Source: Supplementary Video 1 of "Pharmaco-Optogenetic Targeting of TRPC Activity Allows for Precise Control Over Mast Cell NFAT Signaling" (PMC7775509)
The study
The authors use RBL-2H3 cells, a rat mast cell line, made to overexpress single TRPC cation channels (TRPC3, TRPC6 or TRPC7). They test what OptoBI-1, a light-switchable TRPC3/6/7 agonist, does to membrane currents, cytosolic calcium and the calcium-dependent transcription factor NFAT1.

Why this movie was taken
It belongs to the NFAT1 experiments. The file has no descriptive caption, but the text cites this video for cells overexpressing YFP-TRPC6 together with mCherry-NFAT1. The single grey channel should be mCherry fluorescence, showing where NFAT1 is in the cell; YFP is not shown. Cells were in 10 µM OptoBI-1 and received three cycles of UV (365 nm, 10 s) then blue light (430 nm, 10 s), 60 s between cycles. Widefield imaging, 40x oil objective, room temperature. Recordings were taken every 2 s for 12 min; this 20-frame file is probably subsampled, and its frame interval is not stated. No clock, scale bar or light-pulse marker is evident in the frames seen.

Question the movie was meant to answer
Does the distribution of NFAT1 within the cell change during OptoBI-1 photocycling, and if so, how and when?

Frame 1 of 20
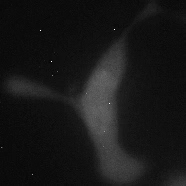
An RBL-2H3 mast cell, spread into a long body with tapering processes, carries two introduced parts: TRPC6, a cation channel not seen in this channel, and mCherry-NFAT1, whose position we follow. In resting cells generally, heavy phosphorylation masks NFAT1's nuclear localisation signal and keeps it in the cytosol. Sustained calcium entry activates calcineurin through calmodulin; calcineurin strips those phosphates and NFAT1 is imported over minutes. Nuclear kinases such as GSK3 rephosphorylate it and send it back out, so its position reads out recent calcium history. OptoBI-1 should let light gate TRPC6, and the test is whether three brief openings, a minute apart, supply enough calcium to move NFAT1.

At the start NFAT1 is spread through the whole cell, filling the processes and the swollen lower end, with no sharply outlined bright nucleus. The central body is modestly brighter, with a faint rounded upper edge that may be the nuclear border. Because widefield light sums through the cell's depth, a thicker centre could explain this as well as some NFAT1 already in the nucleus; equally, the absence of a dark nucleus does not rule out exclusion. The state is best read as largely unstimulated, with substantial NFAT1 still cytosolic.

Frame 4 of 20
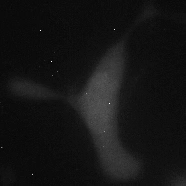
NFAT1 has not visibly moved into the nucleus. mCherry-NFAT1 dims gradually in the central body, the processes and the swollen lower end together, whereas import would brighten the nucleus as the cytosol emptied. A loss shared by all compartments is most likely mCherry bleaching, perhaps with slight focus drift, rather than NFAT1 leaving the cytosol. The rounded upper border of the central region persists, but its contrast with the surrounding cytoplasm has not clearly grown.

The cell itself is slowly remodelling: the tip of the side process draws in slightly, the swollen end pulls back a little, and the concave flank straightens. This is probably ordinary actomyosin and adhesion turnover in a living, spread mast cell; nothing ties it to TRPC6 opening. Without a light marker, we cannot tell whether the first pulse has been given. The cell may be unstimulated, or calcium may have risen without enough time for calcineurin-driven import to show.

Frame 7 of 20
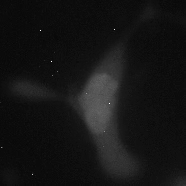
NFAT1 is now moving from the cytosol into the nucleus. The shared fade stops after frame 4 and the compartments part company: the nucleus starts to brighten at frame 5 and by frame 7 is a sharply outlined oval about 20% brighter than at frame 4, while the upper body loses about 20%, the swollen lower end about 14% and the lower arm about 5%. The far side process holds steady, so its NFAT1 has yet to be drawn on noticeably. Bleaching should darken every compartment, and focus drift might sharpen the nuclear edge, but neither readily explains a nuclear gain alongside a cytosolic loss, with the cell's total signal no longer falling. The faint rounded border noted earlier was indeed the upper edge of the nucleus.

The nuclear gain grows from step to step, with no reversal. Probably TRPC6-driven calcium entry has activated calcineurin, which unmasks NFAT1's import signal faster than nuclear kinases can mask it again. Gradual accumulation fits a pathway in which dephosphorylated NFAT1 outlasts brief calcium rises, so that successive pulses can add up; slow NFAT1 rephosphorylation is known to allow this (PMC5128683). Calcium and the light pulses are not visible, so the frames show the translocation but not its trigger. Considerable NFAT1 remains cytosolic, so import is incomplete.

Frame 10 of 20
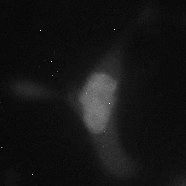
NFAT1 import continues and now dominates its distribution: the nucleus brightens by about a third over this interval, fastest at its start, while the lower arm and the cytoplasm above the nucleus each lose about a fifth to a quarter. The cell's total signal stays nearly constant, so this is mainly NFAT1 changing place, with little net bleaching to hide the gain or to account for the cytosolic loss. The drop out in the lower arm is expected if soluble NFAT1 diffuses through the cell and resupplies the import sites at the nuclear envelope. The far side process fades far less, perhaps because its thin neck slows exchange with the cell body.

Nothing drains back out, so import still outpaces export. Probably calcineurin remains active, or already dephosphorylated NFAT1 is still arriving after calcium has fallen; the two look alike here. If the 20 frames evenly span 12 minutes, they are about 36 s apart, too coarse to resolve a response to each pulse. A substantial cytosolic signal persists, so import is not complete.

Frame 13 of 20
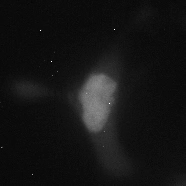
NFAT1 import is slowing. The nucleus gains only about 10% over this interval, against nearly a third in the one before, while the lower arm and upper cytoplasm lose a further 13 to 17% and the side process still fades only slightly. The cell's total signal is flat, so the nuclear gain is NFAT1 still entering. The slowdown may reflect fewer importable molecules, but the cytosol is not empty: the lower arm keeps about two-thirds of its signal from before import began. Waning calcineurin activity, or rising export as nuclear kinases catch up, would look similar at this stage.

Nothing returns to the cytosol, so rephosphorylation has not overtaken import. Within the nucleus NFAT1 is fairly even, apart from a slightly dimmer patch toward the concave side, perhaps a nucleolus or a fold, and it forms no bright foci. The nucleus itself keeps essentially the same shape.

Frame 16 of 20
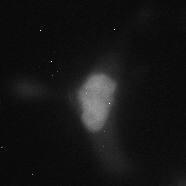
NFAT1 is still entering the nucleus, slowly and at about the pace of the previous interval, so no plateau has been reached. The nucleus gains about another 10% while the lower arm and the cytoplasm above the nucleus lose about as much again and the side process also fades. The nucleus is now about four and a half times as bright as the lower arm, up from about three and a half, and roughly two-thirds of the cell's signal lies over it. The slightly softer cell edges suggest some focus drift, so the exact gain is uncertain, but gain and loss run in opposite directions as import predicts.

No return to the cytosol is visible, so nuclear kinases have not produced net export. Either calcineurin is still active, or calcium has already fallen and rephosphorylation is simply slow; NFAT1's position cannot separate these. In other cells only modest NFAT1 rephosphorylation occurred in the nucleus within 20 minutes (PMC5128683), so retention this long does not require continuing calcium entry.

A faint dimmer band crosses the nucleus near the level of the side process, while the nuclear outline hardly changes. A fold or local thinning could explain it, making this less likely to be NFAT1 redistributing within the nucleus.

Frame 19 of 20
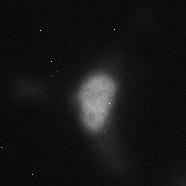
NFAT1 stays concentrated in the nucleus, with no sign of net export. The nucleus gains about 5% over the first two steps of this interval, so a slow import probably continues. It then jumps by a similar amount in the last step, just as the nuclear border and processes blur and a soft halo appears; that jump, and the sharp drop in the side process beside it, are better explained by a focus shift than by a burst of import. The halo is not NFAT1 leaking out, because the processes do not brighten.

The cytosol is not empty: the lower arm still holds about half the signal it had before import began. Continued calcineurin activity or slow rephosphorylation could each keep NFAT1 in the nucleus while this pool drains.

Inside the nucleus, NFAT1 looks more mottled, and a small dim patch near the lower end, on the flank facing the side process, deepens. It was already faintly present at frame 16, so it is probably a standing structure such as a nucleolus or dense chromatin that excludes NFAT1, shown more clearly by the new focal plane.

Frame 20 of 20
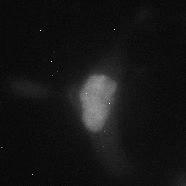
NFAT1 ends the movie mostly nuclear. The nucleus is about 12% dimmer than in the previous frame, while the side process and the cytoplasm above it are a little brighter and the lower arm is unchanged. That pattern could mark the first NFAT1 exported after rephosphorylation, but exported protein should also raise the lower arm, and the nuclear border and processes sharpen together. A return to better focus is therefore the likelier cause, and the nucleus is now about as bright as at frames 15 and 16. One frame cannot settle it.

The lobe on the upper concave side is again dimmer and set off by a faint band, which fits a fold or thinner region seen best in this focal plane. The small dark patch near the lower end is lost, leaving its identity open.

Overall, NFAT1 moved progressively from cytosol to nucleus and stayed, without clear reversal. By intensity the nucleus now exceeds the lower arm about fivefold, and about two-thirds of the cell's signal lies over it, against under half at frame 4; a real cytosolic pool remains. The movement fits calcineurin activation through TRPC6, but this movie alone, without calcium, pulse timing or a control, cannot prove the cause.

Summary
In resting cells generally, phosphorylation keeps NFAT1 in the cytosol. Sustained calcium entry activates calcineurin, which dephosphorylates NFAT1 and exposes its import signal; nuclear kinases later favour export. Here mCherry-NFAT1 reports that balance in a mast cell reported to overexpress TRPC6.

At frame 1 NFAT1 filled the cell body and processes, with only a faint nuclear border. By frame 4 the whole cell, and its neighbour, had dimmed by about a quarter, probably by bleaching, without clear import. The cell's total signal then stopped falling. From frame 5 the nucleus gained signal while the cytosol of the body lost it, fastest around frames 7 to 9. Import slowed by frame 12 but did not stop: the nucleus, relative to the lower arm, rose from 1.4-fold at frame 4 to 1.8 at frame 7, 2.9 at frame 10, 3.7 at frame 13 and 4.5 at frame 16, and was about 5 at frame 20. NFAT1 ended mostly nuclear, with about two-thirds of the signal over the nucleus and a real cytosolic pool left.

If the 20 frames evenly span 12 minutes, accumulation began at about 2.5 minutes, was fastest near 4 to 5 and had slowed by about 7, then continued slowly. The cause of the slowdown is open: fewer importable molecules, waning calcineurin activity or rising export would all fit.

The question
Yes: NFAT1's distribution changes, from cell-wide to mainly nuclear. Frames 1 to 4 show the starting state, frames 5 to 7 the onset, frames 7 to 12 the main movement, and frames 13 to 20 slow further gain and persistence. The nucleus gained signal as the cytosol lost it, with little net loss overall after frame 4, so bleaching or focus drift alone cannot explain the shift. Focus does explain much of the nuclear rise at frame 19 and the fall at frame 20.

The movie answers whether and how clearly, but when only partly. The order is visible, but real times and alignment to the light cycles are not. It also does not establish that OptoBI-1 acting on TRPC6 was the cause; that needs calcium traces, pulse times, and controls with light alone, OptoBI-1 alone and cells lacking TRPC6. In later work on RBL-2H3 cells expressing TRPC6, OptoBI-1 with light raised calcium above light-only or compound-only controls and drove a related factor, NFATc1, into the nucleus (PMC12329589).

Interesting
First, nuclear NFAT1 shows no clear reversal through frame 20. If the three cycles ended early, it outlasted the stimulus, perhaps through lingering calcium or slow rephosphorylation. In other cells only modest NFAT1 rephosphorylation occurred in the nucleus within 20 minutes (PMC5128683), so slow rephosphorylation could suffice. Imaging calcium and NFAT1 together for longer, then adding a calcineurin inhibitor after the last pulse, would separate these.

Second, the far side process keeps its NFAT1 longer than the rest of the cytosol. Its brightness barely changes between frames 4 and 10, when the lower arm loses about a quarter. A thin neck slowing diffusion into the cell body is possible, but the process also shortens and blurs. Confidence is moderate for the lag and low for its cause; bleaching a spot in the process and timing its refilling would test it.

Third, the lower end draws back and the side process tip retracts early on. Calcium-driven actomyosin contraction is possible, but ordinary remodelling or phototoxicity is equally plausible. Confidence is moderate for early movement and low for cause, since fading later hides the edges. A membrane marker, light-only controls and myosin inhibition would help.

